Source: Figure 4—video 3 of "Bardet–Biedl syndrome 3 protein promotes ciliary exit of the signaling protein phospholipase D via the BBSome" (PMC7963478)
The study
The authors use the green alga Chlamydomonas reinhardtii to ask how the small GTPase BBS3 and the BBSome, a protein complex that links cargo to intraflagellar transport (IFT) trains, reach and behave in cilia, and how they affect the signalling protein phospholipase D there. They combine mutants, knockdowns, biochemistry and live imaging.

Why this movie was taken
It belongs to a set comparing normal BBS3 with a GTP-locked mutant (A73L). This one shows the normal form: wild-type BBS3 fused at its C-terminus to GFP, expressed in cells whose own BBS3 is knocked down by miRNA (strain BBS3Res-WT). Live total internal reflection fluorescence (TIRF) imaging, 100x objective, one panel; the greyscale signal is BBS3::GFP. The cilia are the structures under study. Recorded at about 15 frames per second, played in real time; the file contains many repeated frames. No clock or scale bar is visible in the frames supplied.

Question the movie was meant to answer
How is BBS3::GFP distributed in the cilia, and does it move along them, and if so, how?

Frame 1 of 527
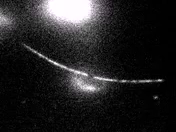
A *Chlamydomonas* cell has two cilia, each built on a microtubule axoneme inside a ciliary membrane. IFT trains shuttle along the axoneme: in earlier work kinesin-2 carries them to the tip at about 2 µm/s, and dynein-1b returns them somewhat faster. The BBSome rides these trains as an adaptor that helps remove membrane-associated proteins such as phospholipase D. BBS3 is an Arl-family GTPase; in other systems its GTP-bound form binds membrane and recruits the BBSome. Here BBS3::GFP, still able to cycle nucleotide, stands in for the depleted endogenous protein, so the movie can test whether it sits still, diffuses, or travels with trains.

BBS3::GFP has already entered both cilia and occupies nearly their full length, with brighter patches on a more continuous signal. The patches could be train-bound clusters or local membrane pools; one frame cannot separate these. The short dark interval between the cilia probably spans their bases, where they bend out of the thin TIRF layer toward the cell, so it need not mean BBS3 is absent. The diffuse glow beside it is probably that cell's body, and the saturated mass probably another cell; chlorophyll autofluorescence may contribute to both. One cilium fades distally, perhaps by lifting off the glass.

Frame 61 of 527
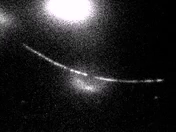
BBS3::GFP dims in both cilia by roughly a fifth while its broad pattern stays put. Both axonemes keep the same curve against the glass, and most bright patches, including three sites in the basal third of the cilium with the faint tip, remain where they began even as their relative brightness changes. In that cilium the mid-ciliary stretch weakens more than the segment nearest the base, and a dim gap begins to set that segment off. In its partner, a dim stretch begins to appear beyond the bright proximal part, and a spot just short of the tip stays bright throughout.

The dimming is most likely bleaching. The camera delivers about 15 distinct images per second, so this interval lasts only about two-thirds of a second, in which an IFT train at published speeds would cover about 1.5-2 µm. Trains passing over a fixed pattern could make the brightness flicker, as could membrane diffusion or noise. I cannot follow one cluster from image to image, so direction and speed remain open.

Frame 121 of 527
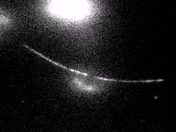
BBS3::GFP keeps a steady distribution along both cilia while its brightness flickers and continues to fall. Both cilia stay occupied from base to tip, and the patches that stand out recur at the same places. The proximal segment of the cilium with the faint tip shifts between several beads and a smoother streak, mostly because the signal between its three sites rises and falls. Its partner stays brighter near the base than at mid-length, and the spot just short of its tip persists. A spot that lasts there fits BBS3 held near the tip, but a fixed point of close contact with the glass would look the same.

The dim gap beyond the proximal segment stays at one place and only varies in depth, so it is not a space travelling between trains. A slight local lift from the glass or a locally depleted patch could explain it, and cell-body glow may brighten the base side.

A train would move only about 0.15-0.2 µm between successive images, much less than the roughly 1 µm between sites, so a bright cluster travelling alone should be traceable. None is, so any moving clusters are weak against the standing pattern.

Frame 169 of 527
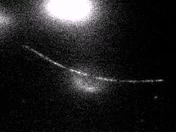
BBS3::GFP becomes more visibly broken into small peaks while still occupying both cilia from base to tip. The proximal segment of the cilium with the faint tip goes from a fairly smooth streak to a row of beads, at the three sites already favoured earlier. Its partner is also more beaded at mid-length. Ciliary signal is now little more than half its starting level, and the stretches between peaks have faded most. Bleaching of a diffuse membrane pool could therefore make less mobile clusters stand out, and a weaker signal looks grainier. Discrete assemblies of BBS3, perhaps with the BBSome, would give this pattern, but trains in steady transit would not keep returning to the same places.

The partner's own dim gap just beyond its bright proximal segment deepens and partly fills at the same place, at a distance from the base similar to the gap in the first cilium. A shared feature of how the cilia lie against the glass is therefore more likely than a space between moving trains. The spot near the partner's tip persists. No cluster can be followed securely, so direction and speed remain open.

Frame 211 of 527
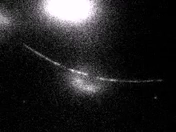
BBS3::GFP keeps occupying both cilia, but the brightest part of its pattern looks anchored rather than travelling. In the cilium with the faint tip, the dim gap beyond the proximal segment widens early in the interval and then stays put. A bright spot on its distal side and the three beads near the base remain at almost the same places. This interval lasts only about half a second, in which an IFT train at the published speed would move about 1 µm, roughly the spacing between beads. The stronger evidence is that the same sites have held since the opening, more than two seconds, when a train would have run several micrometres. These features are not single trains in steady transit. They could be BBS3 held at the membrane or on stalled trains, or places where the cilium lies closer to the glass. Faint specks appear within the gap, though at this signal level they could be noise. Moving clusters may still pass through the fixed pattern.

The partner's gap partly fills while its distal half, including the near-tip spot, dims late. The cell-body glow also spreads then, so a slight focus change is likelier than sudden export.

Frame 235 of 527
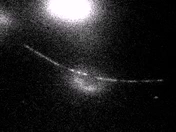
BBS3::GFP stays at three sites in the proximal segment of the cilium with the faint tip while the signal around them changes. This interval is only about a quarter of a second, too short for an IFT train to travel even the 1 µm between beads, so by itself it proves little. But the same sites have been favoured since the opening, about two and a half seconds in all, long enough for a train to travel about 5 µm. That favours BBS3 on stalled trains or at membrane sites, though fixed points of closer contact with the glass remain possible. The beads take turns being brightest, which could reflect exchange or passing clusters, or only flicker.

The spot beyond the gap weakens into a smoother signal for the moment. Specks come and go within the gap, close to the noise, and none gives a traceable path.

The partner's distal half becomes patchier, with a new dim break about 7 µm from the base, while the near-tip spot recovers some signal, so its earlier dimming was not lasting export. Direction and speed remain open.

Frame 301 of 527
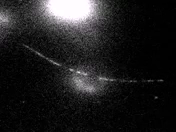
BBS3::GFP remains concentrated at the same three sites in the proximal segment of the cilium with the faint tip, although the amount at each site varies. All three persist throughout. The middle one is usually the strongest, the outermost weakens in places and recovers, and the innermost keeps its share of the falling ciliary signal. The interval lasts about three-quarters of a second, in which a train at the published speed would cover about 1.5-2 µm and pass from one site beyond the next, so these beads look retained rather than carried. Because the outer bead dips while its neighbours stay visible, a general focus shift alone is unlikely. BBS3 could be leaving and rejoining that site, but local lift from the glass or flicker could also explain it.

The gap beyond these beads carries only faint signal, varying close to the noise, so I cannot claim crossings. The partner's distal break stays open at one place and the neighbouring signal becomes more beaded, so that break also looks position-bound. The near-tip spot is weak but stays at its site. No cluster gives a traceable path, so direction and speed remain open.

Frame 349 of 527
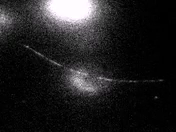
BBS3::GFP loses its sharp three-bead pattern in the proximal segment of the cilium with the faint tip. The outermost bead is the most prominent at first, then loses about half its share of the signal from one image to the next, within a tenth of a second, while the gap beyond it darkens. It stays weak for about a third of a second and then returns at the same place. The two inner beads weaken unevenly into a fainter streak, partly because stronger cell-body glow reduces their contrast, and recover by the end. A retrograde train would move only about 0.2 µm between successive images, so the loss is too quick for a cluster carried across the segment. A small local lift of the cilium could dim the bead and gap together, although rapid release and rebinding at the site cannot be excluded. Recovery at the old position favours fixed binding sites or fixed points of contact with the glass.

The partner's distal break stays mostly open, with slight signal inside it. A spot near the first cilium's tip becomes more prominent at a place where signal has been present for over a second. It could mark BBS3 held near the tip, but I see no arrival or departure. Overall occupancy holds.

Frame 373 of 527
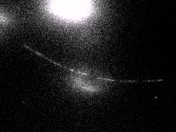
BBS3::GFP gathers again at its earlier sites in the proximal segment of the cilium with the faint tip. Over about a quarter of a second, the weak streak resolves back into three beads at nearly the same positions. The innermost sharpens first and the outermost is bright by the end, while the middle one remains less distinct. Membrane docking or stalled trains could keep refilling these sites, or fixed points of close contact with the glass could keep revealing them. So quick a return to the same places favours changes in view or local exchange over delivery by trains, which could travel only about 0.5-0.8 µm in that time.

A faint speck in the gap also stays in roughly one place, so it does not support a crossing cluster. A spot beyond the gap fades just as the outer bead strengthens, but one cluster covering that distance would far outrun a retrograde IFT train. They are more likely separate fluctuations.

The partner's distal break stays open, and neither tip clearly gains signal. Transport between these sites may continue, but direction and speed remain unresolved.

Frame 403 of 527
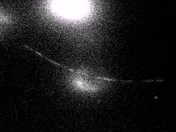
BBS3::GFP drops out of view across the innermost part of the cilium with the faint tip, but probably not because it was exported. The outermost of the three beads stays visible, bright early and a faint spot by the end. The two inner beads blend into a streak and then lose about two-thirds of their signal from one image to the next, about a fifteenth of a second, when an IFT train at published speeds would cover only about 0.2 µm. The cell-body glow brightens and shifts beside them over the same two or three images, and the partner's base stays bright. The body has therefore probably rocked, lifting this ciliary base from the glass or swamping its signal, although rapid release of BBS3 cannot be excluded. The loss of the two basal beads but not the outer one fits a tilt that acts mainly nearest the cell.

Faint signal in the gap varies close to the noise. The partner's distal break is now almost empty at its usual place, with BBS3 still present beyond it. Neither tip clearly gains signal, and no cluster traces a path.

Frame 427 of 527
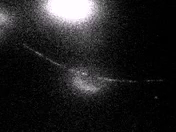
BBS3::GFP reappears near the base of the cilium with the faint tip within about a tenth to a fifth of a second of its loss, so the sudden drop was probably a loss of view rather than export. The inner beads return while the cell-body glow is still strong, making a local lift from the glass likelier than swamping alone. Fast refilling is less likely at this speed, since a train would travel only about 0.2-0.5 µm in that time.

The beads blur, sharpen again, then give way to one bright inner spot between the two sites seen in the image just before. If the middle bead moved baseward to become this spot, it covered more than half a micrometre in about a fifteenth of a second, roughly 10 µm/s and about three times the retrograde IFT speed. One site fading as another brightens is therefore the better reading, and the positions are less strictly fixed than they looked.

In the partner, the distal break stays open at its usual place with, at most, faint signal inside it. Neither tip clearly gains signal.

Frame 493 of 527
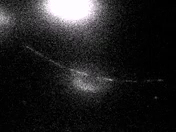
BBS3::GFP now spans the gap in the cilium with the faint tip more evenly, and it brightens at the site near the partner's tip. The gap partly fills, fluctuating around half the ciliary average, while the proximal beads merge into streaks and partly separate again. The partner's distal break carries only faint signal, near the noise, and stays largely open, so the two cilia need not be changing together. A small local change in how the first cilium lies against the glass, or BBS3 entering the gap, could explain the filling.

The inner position that brightened earlier gains no support as a retrograde step: signal persists around it rather than continuing toward the base.

The spot just short of the partner's tip roughly doubles its share of the ciliary signal and holds its place for about 0.4 seconds. The same site was bright at the opening and never disappeared for long, so this is a revival rather than a new arrival. In earlier work, IFT trains rest at the tip for about 3 s before turning back (PMC5662288), so BBS3 may be waiting there, perhaps replenished by successive trains. I did not see it arrive, though, and closer contact with the glass could look the same.

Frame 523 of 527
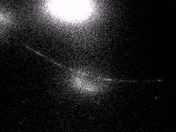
BBS3::GFP still occupies both cilia as the movie closes, and its largest change is probably another brief loss of view. The proximal segment of the cilium with the faint tip sinks into the cell-body glow within about a tenth of a second, returns in the next image as a streak with a separate outer spot, then weakens again. This repeat of the earlier dropout favours small movements of the cell against the glass over release and refilling, though exchange remains possible.

In the partner, signal inside the distal break is near the noise. The near-tip spot dims and brightens again in place, so BBS3 may be held there or delivered repeatedly; that still fits trains pausing before return, but I see neither arrival nor departure.

Taken over the whole movie, which covers about 6 s, kymographs of every distinct image show a strong standing pattern and, beneath it, weak movement in both directions at roughly 2-3 µm/s, more than flicker in place would give. This assumes 15 distinct images per second and cilia about 11 µm long. Tagged BBSome subunit BBS2 travels at about 2.0 µm/s toward the tip and 3.2 µm/s back (PMC5703605), so a share of BBS3 probably rides IFT trains, although no single train stands out.

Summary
BBS3 is a small GTPase that works with the BBSome, the adaptor linking membrane proteins to IFT trains for removal from the cilium. Here wild-type BBS3::GFP replaces the depleted protein in one cell's two cilia. The file holds 88 distinct images, nearly all repeated six times, so at about 15 images per second it covers about 6 s.

At the start, BBS3::GFP fills both cilia almost from base to tip. By about 1.9 s (frame 169) it looks more beaded. Three proximal sites in the cilium with the faint tip recur from the opening onward and stand out from about 2.3 to 3.3 s (frames 211–301); they blur and reform by 4.1 s (frame 373). Near 4.5 s (frame 403) the two innermost beads of that cilium drop out in a single image and return within about a fifth of a second, so the cell probably moved against the glass. A near-tip spot in the partner is present from the start, weakens, and revives from about 5 s. By the end both cilia keep only about a fifth of their starting signal; bleaching is the likeliest cause.

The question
BBS3::GFP occupies nearly the full length of both cilia (frame 1), as a more continuous signal with brighter patches that becomes increasingly punctate (frames 169 and 301). Most of the visible pattern stands still: the same peaks and gaps persist throughout. Beneath it, kymographs of every distinct image carry weak movement in both directions, at roughly 2–3 µm/s if cilia are about 11 µm long and the movie plays in real time. It exceeds what flicker in place would give, and matches the speeds published for IFT and for the BBSome subunit BBS2 (PMC5703605). Bidirectional IFT of part of the BBS3 pool is therefore supported, with moderate confidence. It is a pooled signal: no single cluster is securely followed, so train frequency and exact speeds remain open. The same test on the GTP-locked movie gave a less clear result that depended on the settings, so I draw no difference between the two forms.

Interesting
1. BBS3 peaks recur at nearly the same sites for the whole 6 s, when a train could run the length of a cilium. They could mark stalled trains or membrane docking; confidence is low to moderate, because fixed contacts with the glass could look alike, and the GTP-locked movie also shows standing peaks. Imaging BBS3 with an IFT protein and a uniform membrane marker would separate these.

2. The ciliary signal falls by about four-fifths and its smooth part fades most, leaving beads, while the cell-body glow falls by only about a quarter. A fluorescent spot stuck to the glass also loses about half its light, and the GTP-locked movie fades similarly, so bleaching probably dominates. Six seconds may simply be too short for fresh BBS3 from the cell to replace it, and the smooth and clustered pools may exchange slowly. Photobleaching one cilium and tracking recovery, with and without IFT, would measure supply.

3. The partner's near-tip spot is present from the start, dims and brightens in place. BBS3 may wait there while trains turn around, which takes about 3 s in earlier work (PMC5662288); confidence is low, with one spot and no arrival seen. Two-colour imaging with an IFT protein could test whether BBS3 arrives and leaves with trains.

